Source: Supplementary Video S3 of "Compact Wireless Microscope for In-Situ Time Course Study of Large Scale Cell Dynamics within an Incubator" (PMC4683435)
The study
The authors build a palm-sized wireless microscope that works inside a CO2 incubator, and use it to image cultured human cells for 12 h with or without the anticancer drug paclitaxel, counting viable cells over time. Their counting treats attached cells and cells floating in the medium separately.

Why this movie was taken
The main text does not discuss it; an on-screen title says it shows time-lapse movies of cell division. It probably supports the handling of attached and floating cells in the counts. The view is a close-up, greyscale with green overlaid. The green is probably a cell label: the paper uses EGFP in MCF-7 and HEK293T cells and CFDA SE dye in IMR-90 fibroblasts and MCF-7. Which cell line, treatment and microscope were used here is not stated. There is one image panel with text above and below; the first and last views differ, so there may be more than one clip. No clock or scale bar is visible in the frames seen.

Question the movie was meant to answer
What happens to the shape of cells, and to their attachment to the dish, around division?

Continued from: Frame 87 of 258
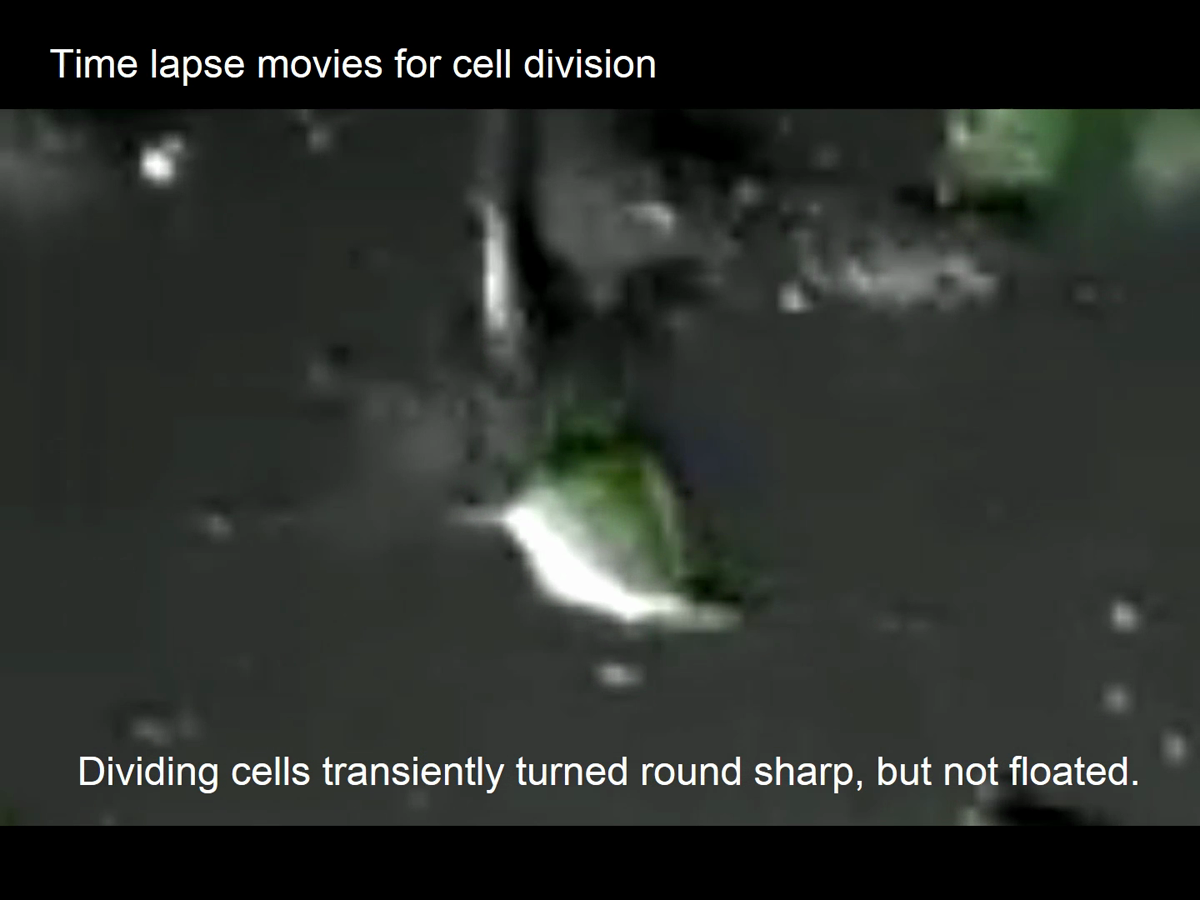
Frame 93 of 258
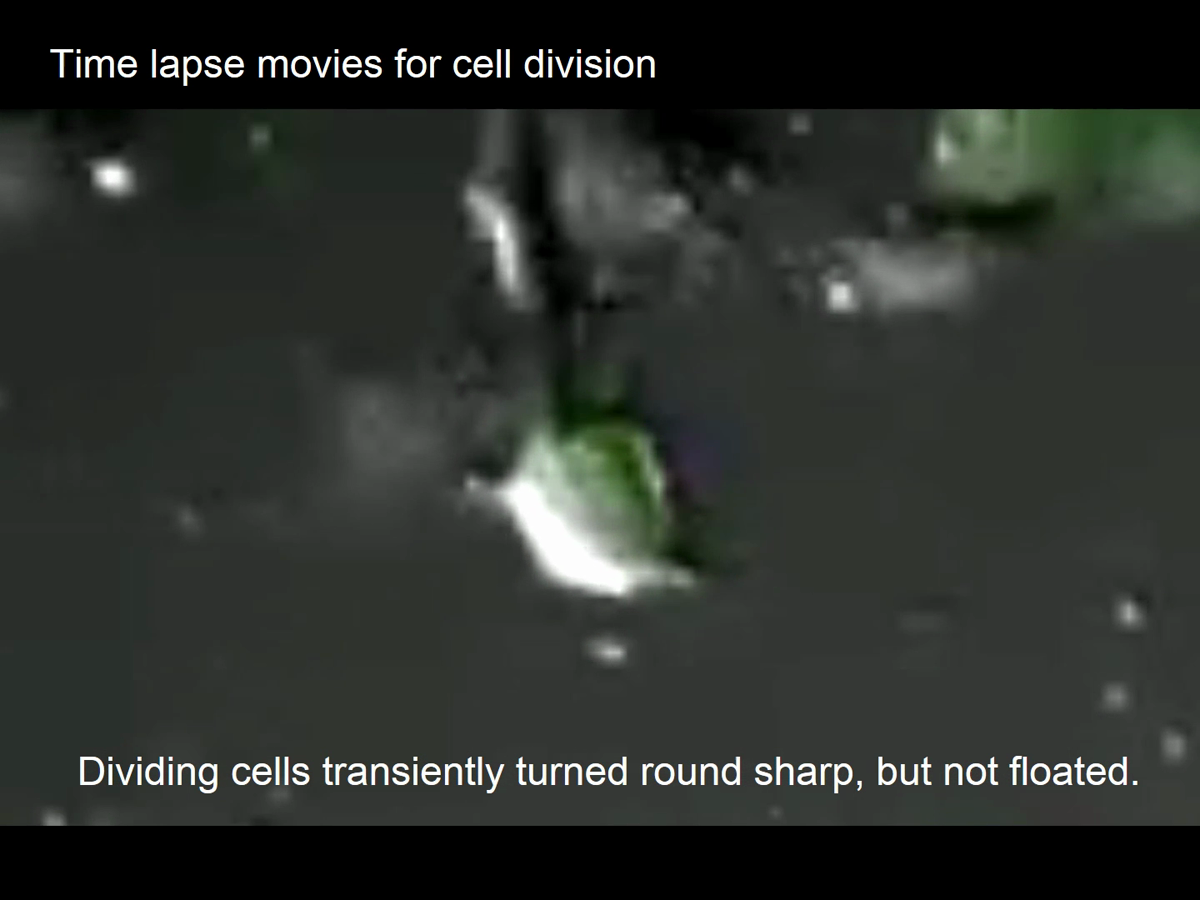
The central cell continues to round up, but more slowly than in the burst at frame 87, and mitotic entry remains the best reading. It steadily reels in the foot at one end, while the body shoulder above the opposite tether fills out and steepens, giving a stubbier, fuller profile. Cortical tension is probably pulling the last flat margin into the body. A beaded tip persists beyond the body at that end, as expected of a retraction fibre that holds a little cytoplasm after the margin has withdrawn.

The cell also slips slightly toward the grey neighbour while some distant specks stay put, so its grip is probably weaker, though it has not floated away. The small particle below it shifts the same way, so it may still be linked by an unseen strand or may simply be drifting. No furrow or daughter pair is visible.

The neighbour's upright edge tilts and shortens, and the granular patch gathers into a smoother mass, suggesting retracted membrane; neither cell divides.

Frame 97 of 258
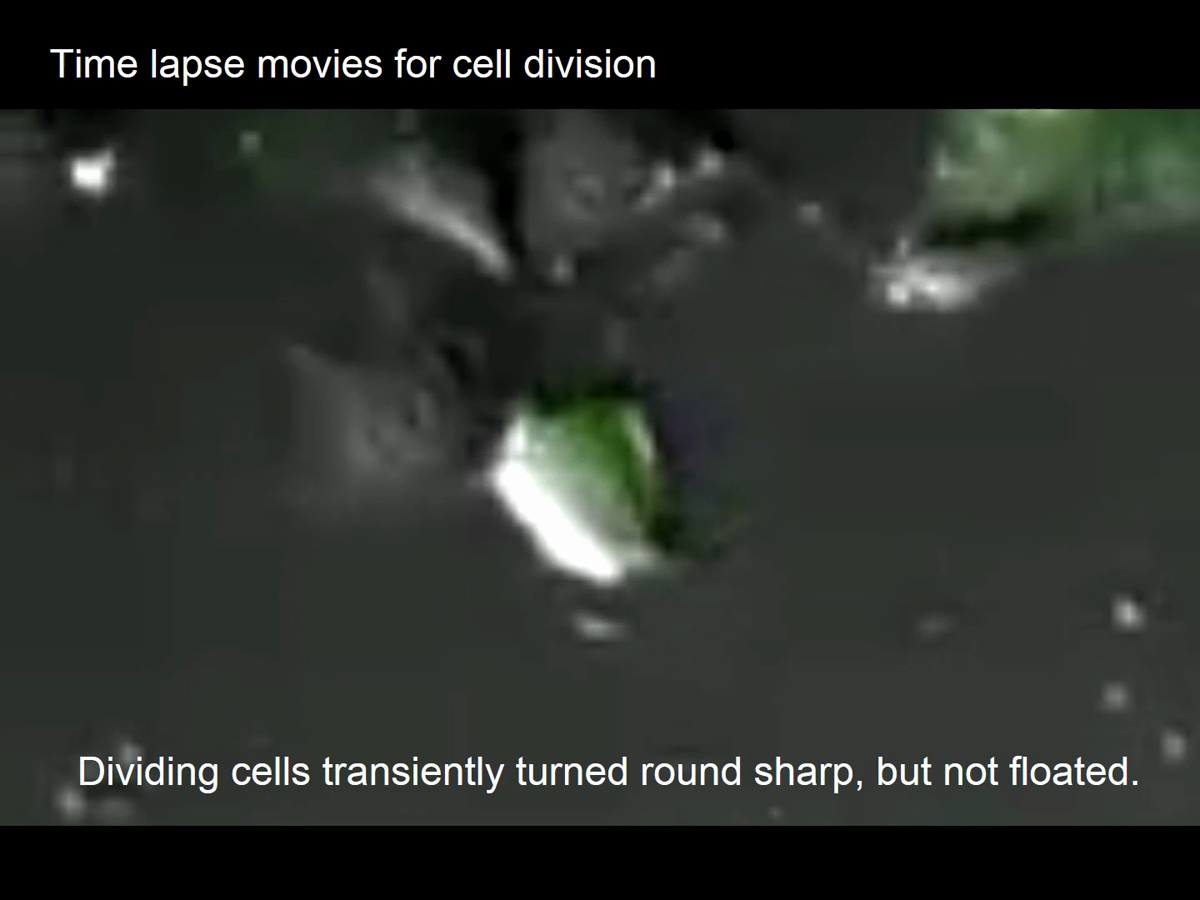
The central cell has drawn in nearly all of its remaining flat margin, bringing it closer to a fully rounded mitotic state; nothing here marks the chromosomes, so the stage cannot be read. The beaded tip beside the grey neighbour goes first, leaving at most a trace, and the foot at the opposite end then shortens to a stub. This order suggests the last tethers are released or thinned one at a time as cortical tension pulls the membrane in. The outline is still angular rather than spherical, so some points probably remain held, and no furrow or second body appears.

The cell creeps a little further toward the neighbours. The particle below moves the same way while nearby specks stay still, which modestly favours a link to the cell over free drift. Weaker anchorage still falls well short of floating.

The neighbour's bright edge swings away, opening a gap beside the rounding cell, while the grey margin broadens into a faint fan, which could be a spreading lamellipodium or the thin body of a neighbouring cell. The granular mass brightens and shifts toward the labelled cell, perhaps as a retracting process.

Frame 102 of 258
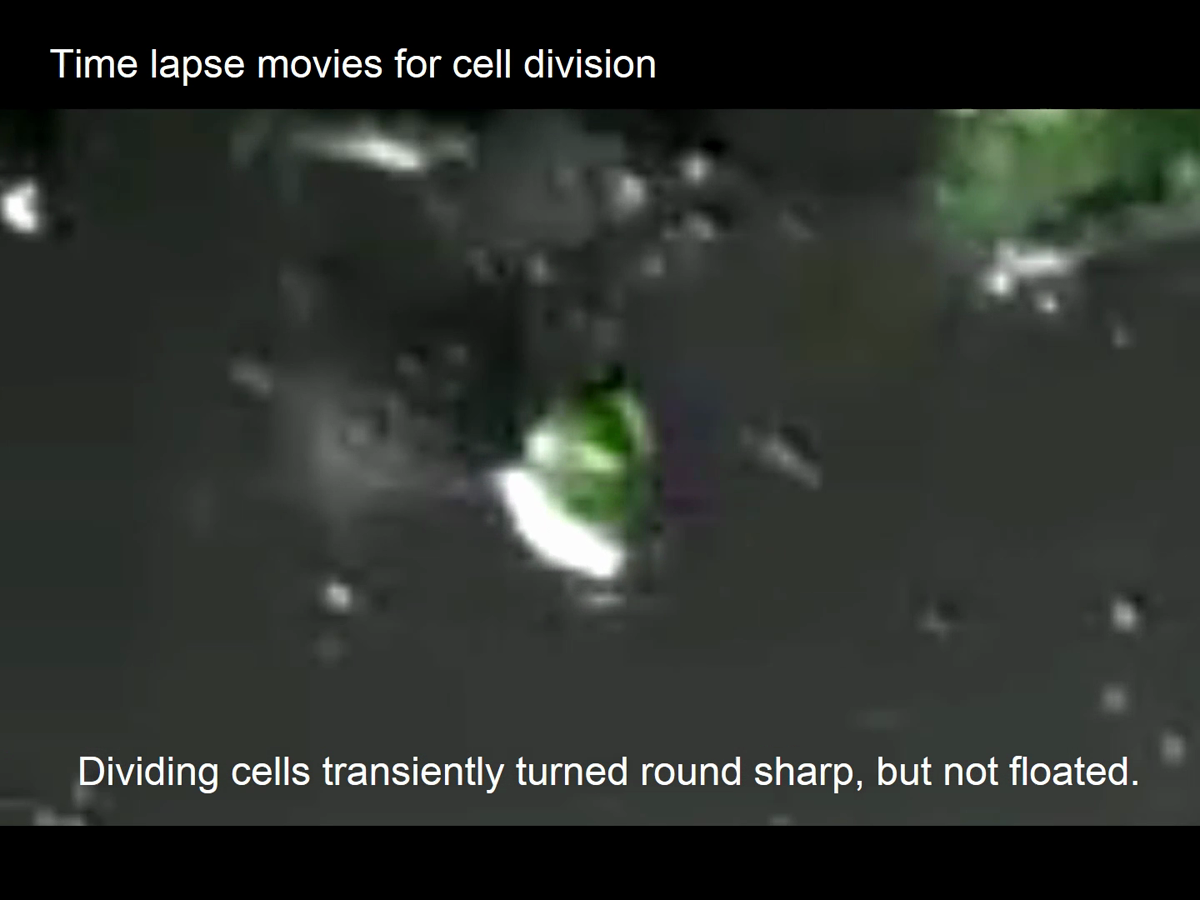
The central cell has probably begun cytokinesis. It holds a nearly steady rounded form for most of the interval, then in the last step a notch cuts into the side facing the neighbours and a bright band crosses the body. Labelled cytoplasm now lies on both sides of the band, and each part has its own lit face, as two domed bodies would under oblique light. In dividing animal cells generally, RhoA directs an actomyosin ring to pinch the cell between separating chromosomes. A cortical fold or bleb could look similar, so two lasting daughters are needed as proof.

The last foot disappears at the same time, yet a faint strand still runs from the opposite corner toward the grey fan and the cell stays put, so division is apparently proceeding while anchored.

The neighbour's bright edge swings sharply away in the same step, widening the gap, consistent with retraction.

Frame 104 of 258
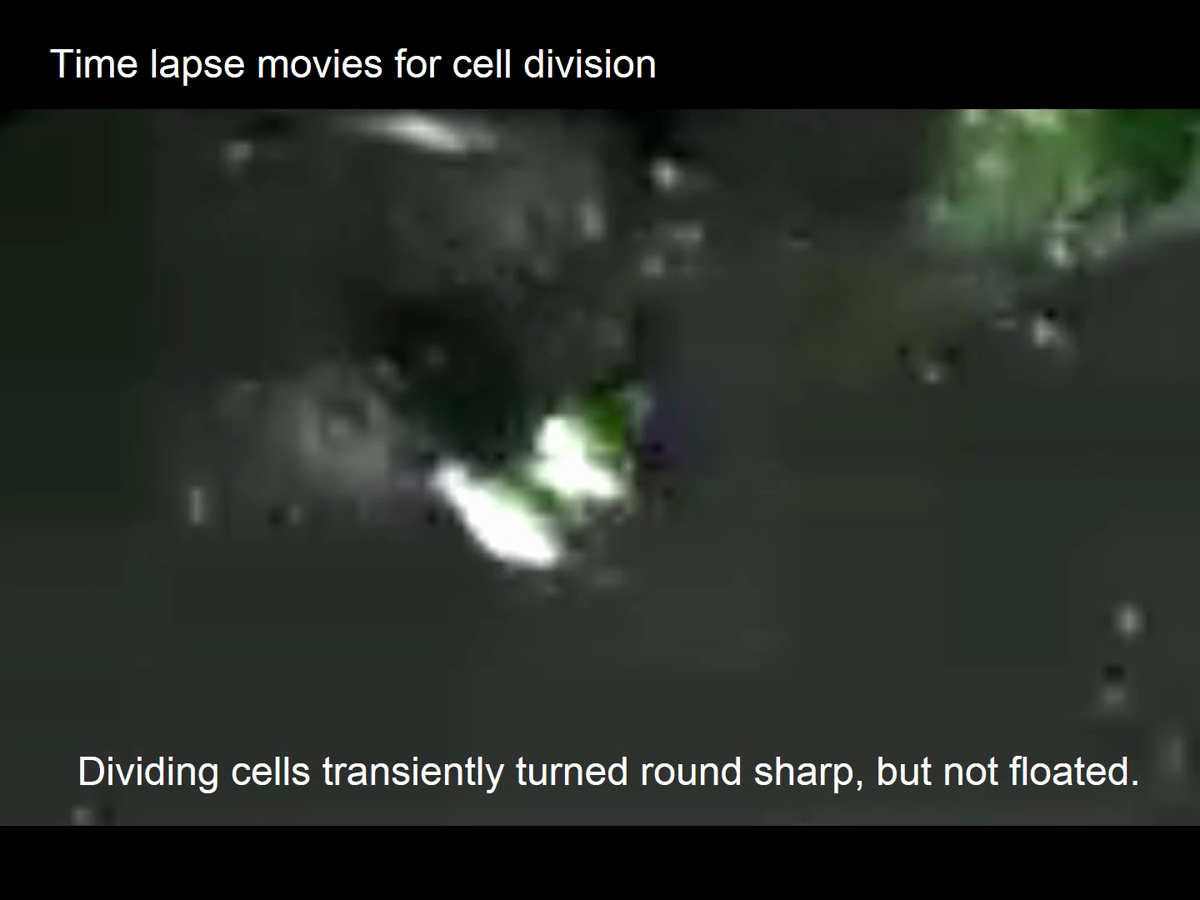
The central cell is now well into cytokinesis: the notch from frame 102 has widened into a cleft, and two bodies stand side by side, each with its own strongly lit face and labelled, shaded flank. A fold or bleb would not be expected to split the cell into two such comparable domes, so division is now well supported. The daughter nearer the grey fan has moved toward it by about a quarter of the rounded cell's length while its sister shifts much less, so the pair lengthens across the cleft. Spindle elongation and a contracting actomyosin ring would push and pinch the two apart in this way. A faint strand toward the fan was visible just before, but nothing here shows that it pulls, and the daughter may simply be swinging on weak attachments. Label lies between the bright faces, but I cannot tell a remaining cytoplasmic bridge from one daughter's shaded side, so abscission is not shown.

Both daughters remain in place as a pair, with no sign of floating, and neither has clearly flattened. The grey fan gathers into a rounder patch, perhaps retracting.

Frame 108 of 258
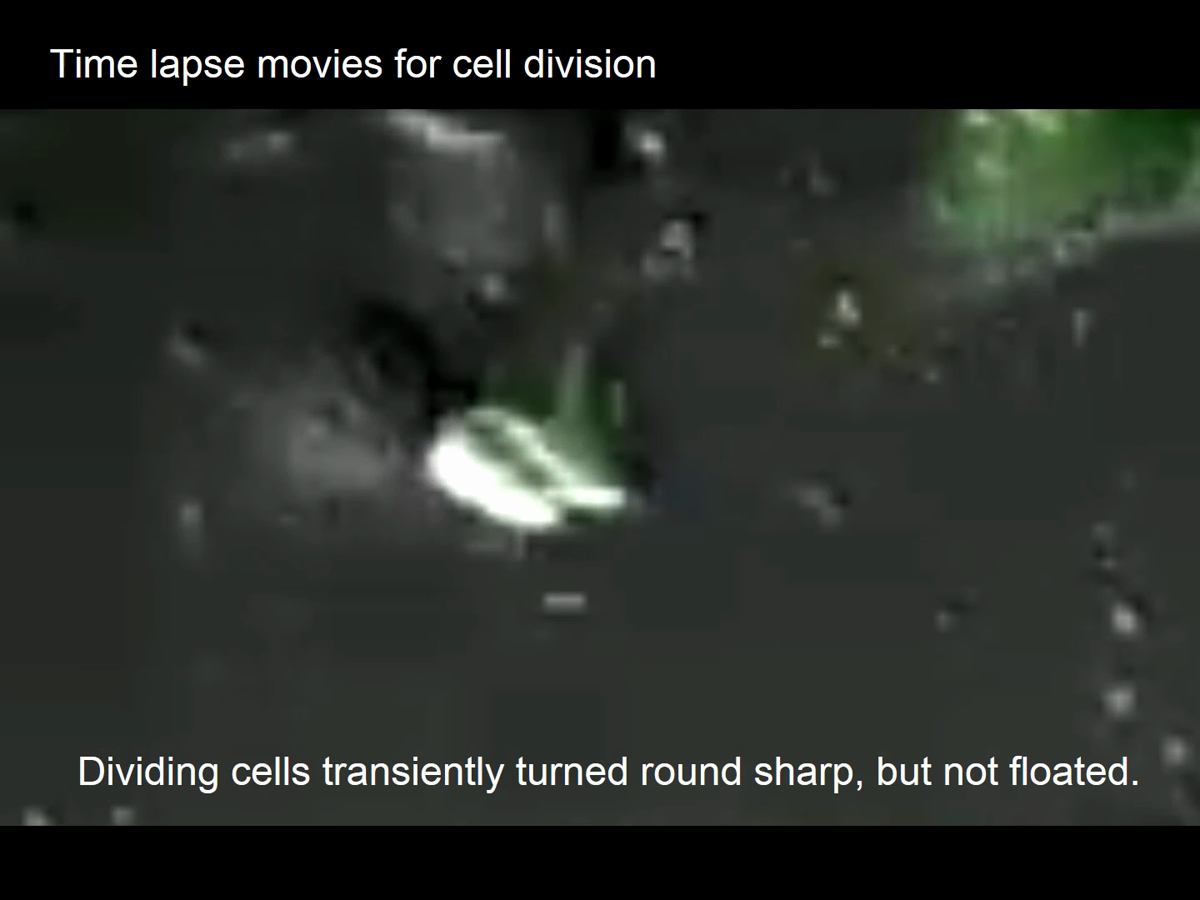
The daughters have drawn back together, and one has probably begun respreading, so the rounded state is already starting to reverse. In the first step, the daughter nearer the grey fan swings back toward its sister and the cleft narrows. By the end the two lie side by side, still divided by a strip of label. Cortical relaxation after furrowing, or a remaining intercellular bridge, could hold them together; abscission cannot be judged.

In the second step, the sister's broad lit face thins to a narrow ridge, while fainter label extends away from the cleft with a slender upright process. This suggests it is flattening there, probably as falling mitotic Cdk1 activity permits new adhesions and Rac-driven actin protrusion. The process could instead follow an old retraction fibre. The fan-side daughter remains thick and bright, so respreading appears uneven. The pair has not floated off.

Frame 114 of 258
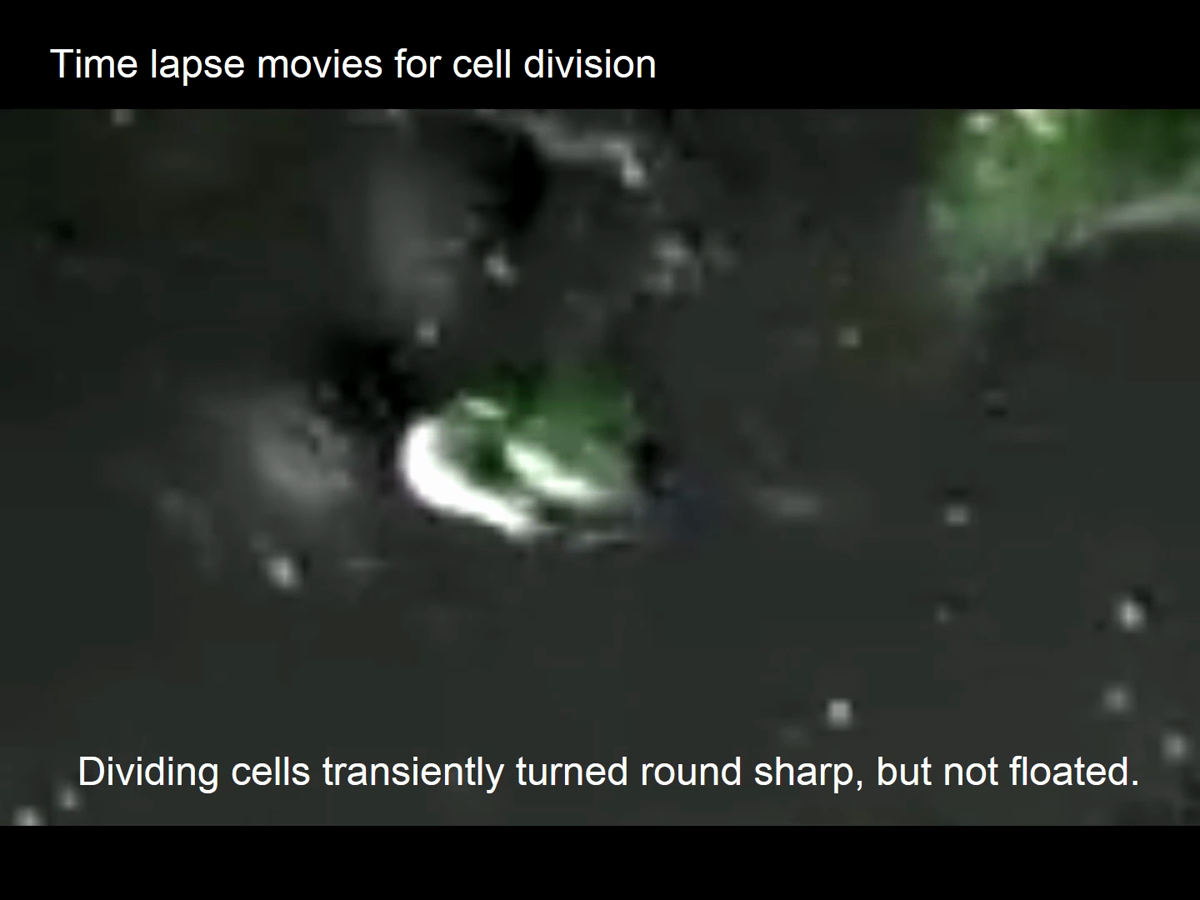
The daughters remain separate and anchored, but are reattaching unevenly. The sister farther from the grey fan continues to flatten: its label spreads into a broader, more even area behind a narrow lit face, mostly in the last step. Its slender upright process disappears in the first step while this broadening continues, so that process was probably a transient protrusion or old retraction fibre, and the sister is now probably laying down new adhesions along a wide margin.

The fan-side daughter stays tall and strongly lit. Its outer edge becomes knobbly, then smooths into a crescent in the last step. This may be blebbing, in which pressure pushes membrane off a weakened cortex until actomyosin pulls it back; in other dividing cells, polar blebs relieve cortical tension during cytokinesis. A dark groove now separates its face from the sister's, though a thin bridge could remain.

The particle below the pair rises until it lies close against the daughters' lower edge. It may be stuck to the cells or joined by an unseen strand, or it may simply have drifted there.

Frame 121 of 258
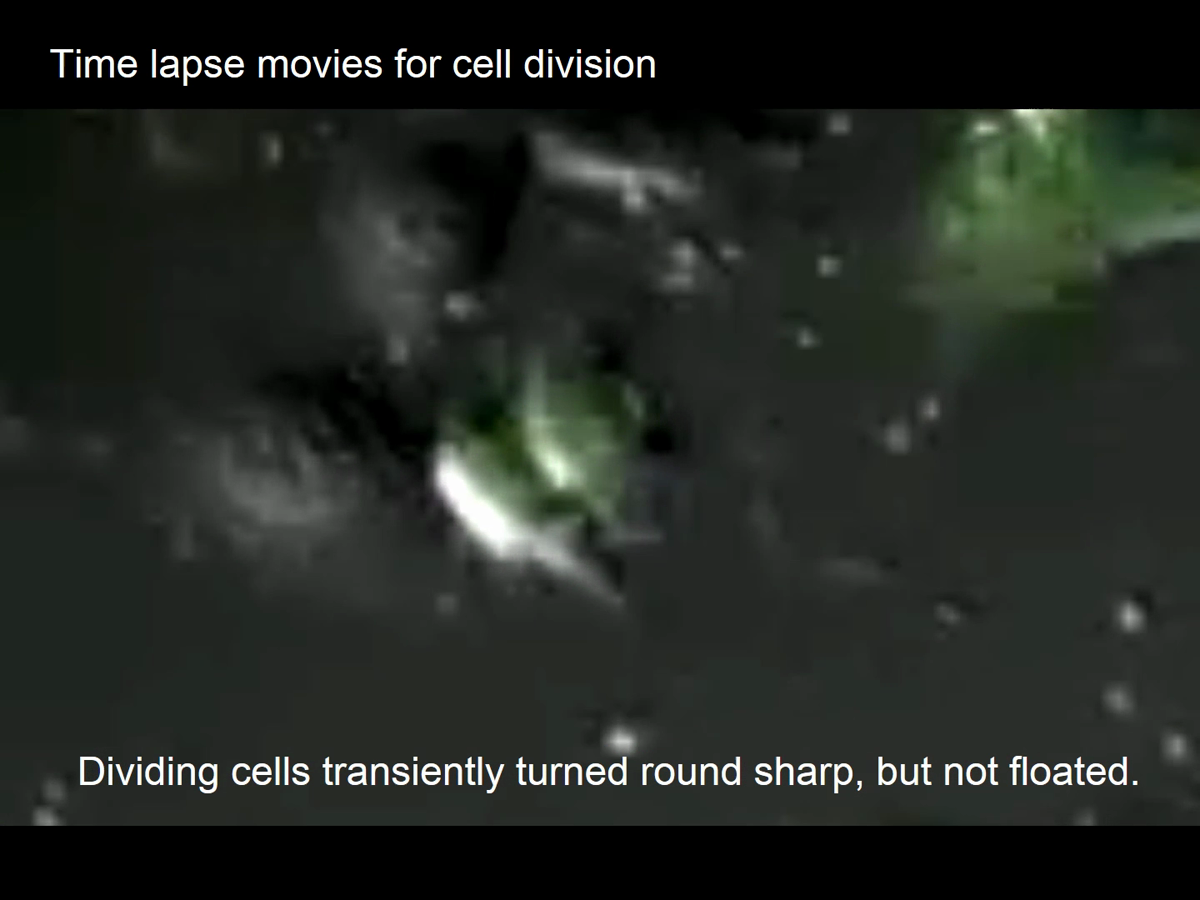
Both daughters are now reattaching, with the fan-side one joining in. Its knobbly outer edge smooths away early, and its crescent-shaped face straightens and then narrows. From about midway a thin, tapered process grows from its end farther from the neighbours, and it is longest in the last step. Actin protrusion stabilised by new integrin adhesions would produce this, although it could be following an old retraction fibre. Losing the knobs without losing the cell suits blebs being pulled back as the cortex recovers.

The sister's lit ridge becomes thinner and more upright, and its labelled body reaches a pointed tip at the opposite end. The two cells therefore lengthen side by side along the cleft, probably starting to regain an elongated shape. They remain close together, so a bridge cannot be excluded, and they are not floating.

The grey fan broadens and fades, consistent with flattening, so the possible retraction noted at frame 104 did not last.

